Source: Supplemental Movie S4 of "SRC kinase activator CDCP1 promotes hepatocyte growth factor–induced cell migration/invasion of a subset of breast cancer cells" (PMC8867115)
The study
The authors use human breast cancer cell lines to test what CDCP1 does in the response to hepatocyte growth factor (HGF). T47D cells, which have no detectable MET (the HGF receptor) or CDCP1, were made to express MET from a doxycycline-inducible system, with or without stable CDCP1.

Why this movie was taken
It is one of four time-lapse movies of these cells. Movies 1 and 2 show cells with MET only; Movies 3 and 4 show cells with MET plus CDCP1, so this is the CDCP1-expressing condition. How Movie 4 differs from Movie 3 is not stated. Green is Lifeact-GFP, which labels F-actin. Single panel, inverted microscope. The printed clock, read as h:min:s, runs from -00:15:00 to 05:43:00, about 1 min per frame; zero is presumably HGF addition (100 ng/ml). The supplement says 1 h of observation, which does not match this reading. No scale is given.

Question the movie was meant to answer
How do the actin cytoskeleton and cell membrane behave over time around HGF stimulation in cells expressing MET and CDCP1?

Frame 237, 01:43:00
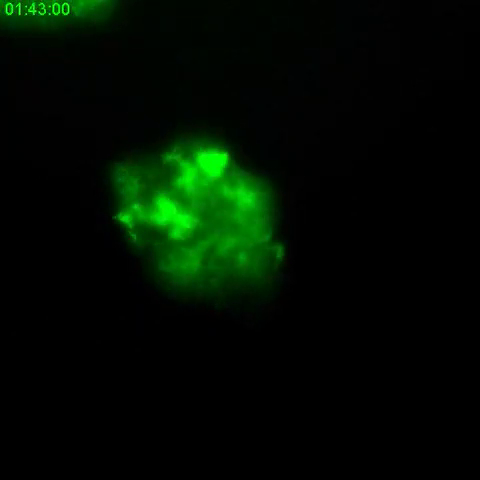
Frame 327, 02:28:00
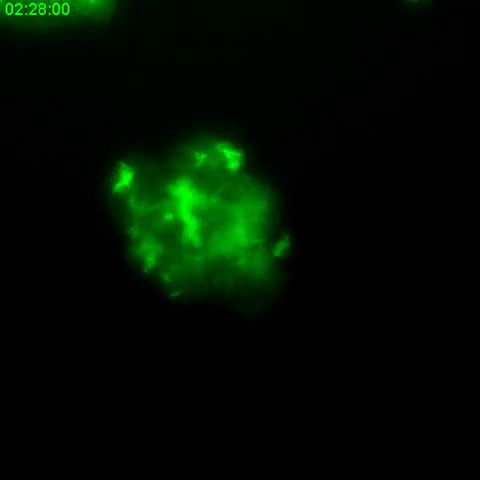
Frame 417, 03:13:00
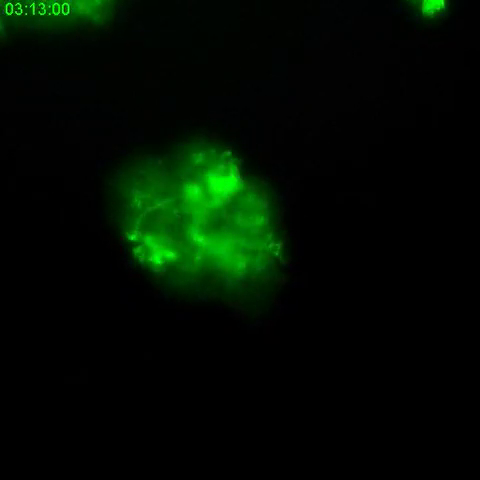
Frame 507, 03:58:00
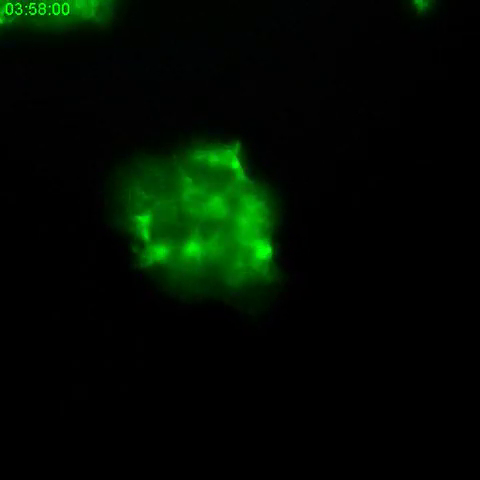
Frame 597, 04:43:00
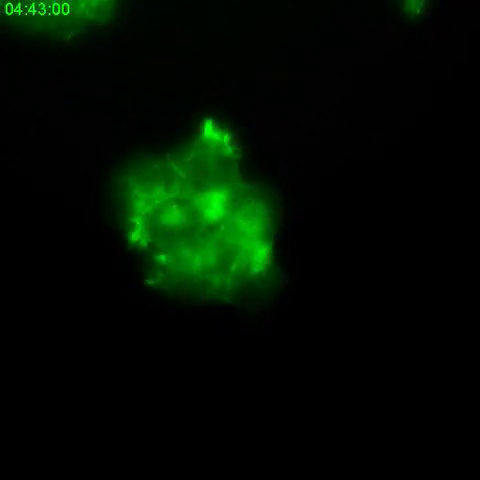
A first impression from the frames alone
Ruffling hotspots may sit where cell-cell boundaries meet the free edge. Seen: from about 148 min a thin curved strand runs inward from the flank. Its outer end repeatedly coincides with ruffles or dense tufts (frames 410, 417, 430), and in frame 553 it lies next to the end of the beaded marginal arc. A second thin strand lies beside the base of the repeatedly protruding tip. The opposite-flank bud recurs at the corner where the dim lobe joins the body. In the second field, the neighbour's pointed protrusion lies where an internal line meets the margin. Inference: if these lines are cell boundaries, protrusion is placed by junction ends, which could explain why sites persist while their actin turns over in minutes. A junction-anchored site could also explain protrusion without scattering. There is no junction marker and the number of cases is small.

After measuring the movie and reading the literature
Lasting ruffle sites, unproven link to boundaries
In one stimulated cancer cell island, ruffles kept returning to three edge sites for hours, two of them beside lines that may be cell boundaries, but across four islands the match with boundary ends was no better than chance.

The idea is that ruffles after HGF keep forming where cell boundaries meet the free edge. The tests that count did not support it as a rule. Rotating five marked ends around the Movie 4 island gave equally good matches (p=0.14-0.25 along the contour, 0.51-0.84 by angle), and four islands together gave p about 0.24. The decisive test, a junction marker, cannot be run on these movies.

Two parts of the observation hold. A thin strand runs inward from the left flank and survives averaging in most windows from frame 327 on. Ruffling is localised: the flank and tip stay active from HGF addition to the end, and a right-hand bud becomes frequent later, while the upper-left sector falls quiet. Two of these three sites lie by a marked end. The strand's end holds 12-25% of edge signal against 7% expected.

The third site does not fit cleanly. At two of three thresholds the tip peaks on a lobe between two notches, far from either; at the lowest threshold its strongest peak is beside the right notch. The notch beside the second strand is almost silent. The flank was active before the strand could be reliably seen, although dorsal ruffles may have hidden it. The reader's second field is a splice: frames 705 and 709-717 are from Movie 3.

The other movies divide. Movie 1 (no CDCP1, p about 0.03) and Movie 3 (CDCP1, p=0.004-0.067) show nearness to ends; Movie 2 (no CDCP1) has its lasting ruffle at a free corner (p about 0.73). I marked ends by eye, unblinded. A partial bias is neither shown nor excluded.

My preferred reading, at about 45%, is that particular outer cells ruffle on their free margins, which boundaries necessarily bound. Edge curvature was not measured and no cause was tested. Source Fig. 7C, where CDCP1 outlines junctions, shows ruffles along an outer cell's margin, with one patch beside a junction end; Fig. 7B shows PIP3 and ARHGEF7 on lines at an apparent meeting point of cells, which favours the reader. In the passages and figures opened, the paper does not analyse ruffle position.

Stable free-edge protrusion by outer cells is known (PMC2913244), as is growth-factor protrusion at fixed corners (PMC3237434). What remains new is small: the long timing of three sites in one island. A deciding test would film Lifeact with a junction marker, mark ends blind, and separate end distance from edge curvature over many islands.

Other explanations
(1) Junction ends bias or place ruffles (first reader), about 20%. For: strand end and flank within about 10 deg; bud line; Movie 1 p about 0.03 and Movie 3 p=0.004-0.067; share of ruffle signal near ends 0.52-0.60 (Movie 1) and 0.57-0.64 (Movie 3) against 0.32 of the edge, 0.54-0.56 (Movie 4) against 0.41; Fig. 7B. Against: Movie 2 share 0.04-0.11 against 0.32; tip; quiet notches; combined p about 0.24; no marker. (2) Coincidence, about 20%. For: five ends cover 41% of Movie 4's edge at +/-4% of perimeter; unblinded marking. Against: Movies 1 and 3 each fall near or below 0.05. (3) Shape or adhesion corners, as on square islands (PMC3237434), about 15%. For: tip sector already positive before HGF, Movie 2 corner. Against: no adhesion marker, curvature unmeasured, and protrusion itself makes edges convex. (4) On the strand's identity only: actin bundle, retraction fibre or ruffle base instead of a boundary, about 35%. For: Lifeact labels any bundle. Against: it stays in place for hours. (5) Artefact: the splice is real and removes the reader's second-field case; the case seen in that field belongs to Movie 3. Drift is small in Movie 4 (centroid SD 1.6 and 1.2 px from f331). Saturated pixels were at most 0.57% of the whole frame in the frames sampled, a larger share of the cell, and bleaching was not measured separately.

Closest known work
Nearest, PMC2913244 (opened): in neural crest clusters outer cells make large stable protrusions at the free edge; N-cadherin contact inhibits Rac1 at the contact and raises it at the free edge. Same: stable free-edge protrusion in outer cells of clusters. Differs: protrusions are not located at contact ends; other cells and ligand. PMC3237434 (opened): PDGF gives unconfined ruffles at 5-10 min, then lamellipodia at corners of square single fibroblasts, needing paxillin. Same: early spread, later fixed sites. Differs: single cells, imposed shape. PMC10173786 (opened): Arp2/3-dependent lamellipodia-like protrusions along MDCK junctions in confluent layers; no free edge in the passages read. PMC5902610, PMC4289068, PMC5738342: abstracts only. Left as new: only the hours-long timing of three edge sites in one HGF-treated T47D island, and an unproven nearness to possible boundary ends. My ten or fewer searches found no map of HGF ruffles against junction ends; that is a limited search.

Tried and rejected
Second field as part of this experiment: rejected, Movie 3 splice. Dating the strand to about 148 min: not possible, and the automatic trace jumped at x>=170, so its contrast is approximate. Hotspots arising only late: rejected, flank and tip active from HGF addition. CDCP1 movies together, p=0.016-0.021, as a CDCP1 effect: rejected, grouped after the fact, and Movie 1 without CDCP1 shows the same. Needed but not run: curvature against ruffling, blinded marking, junction marker, actin turnover at a site.

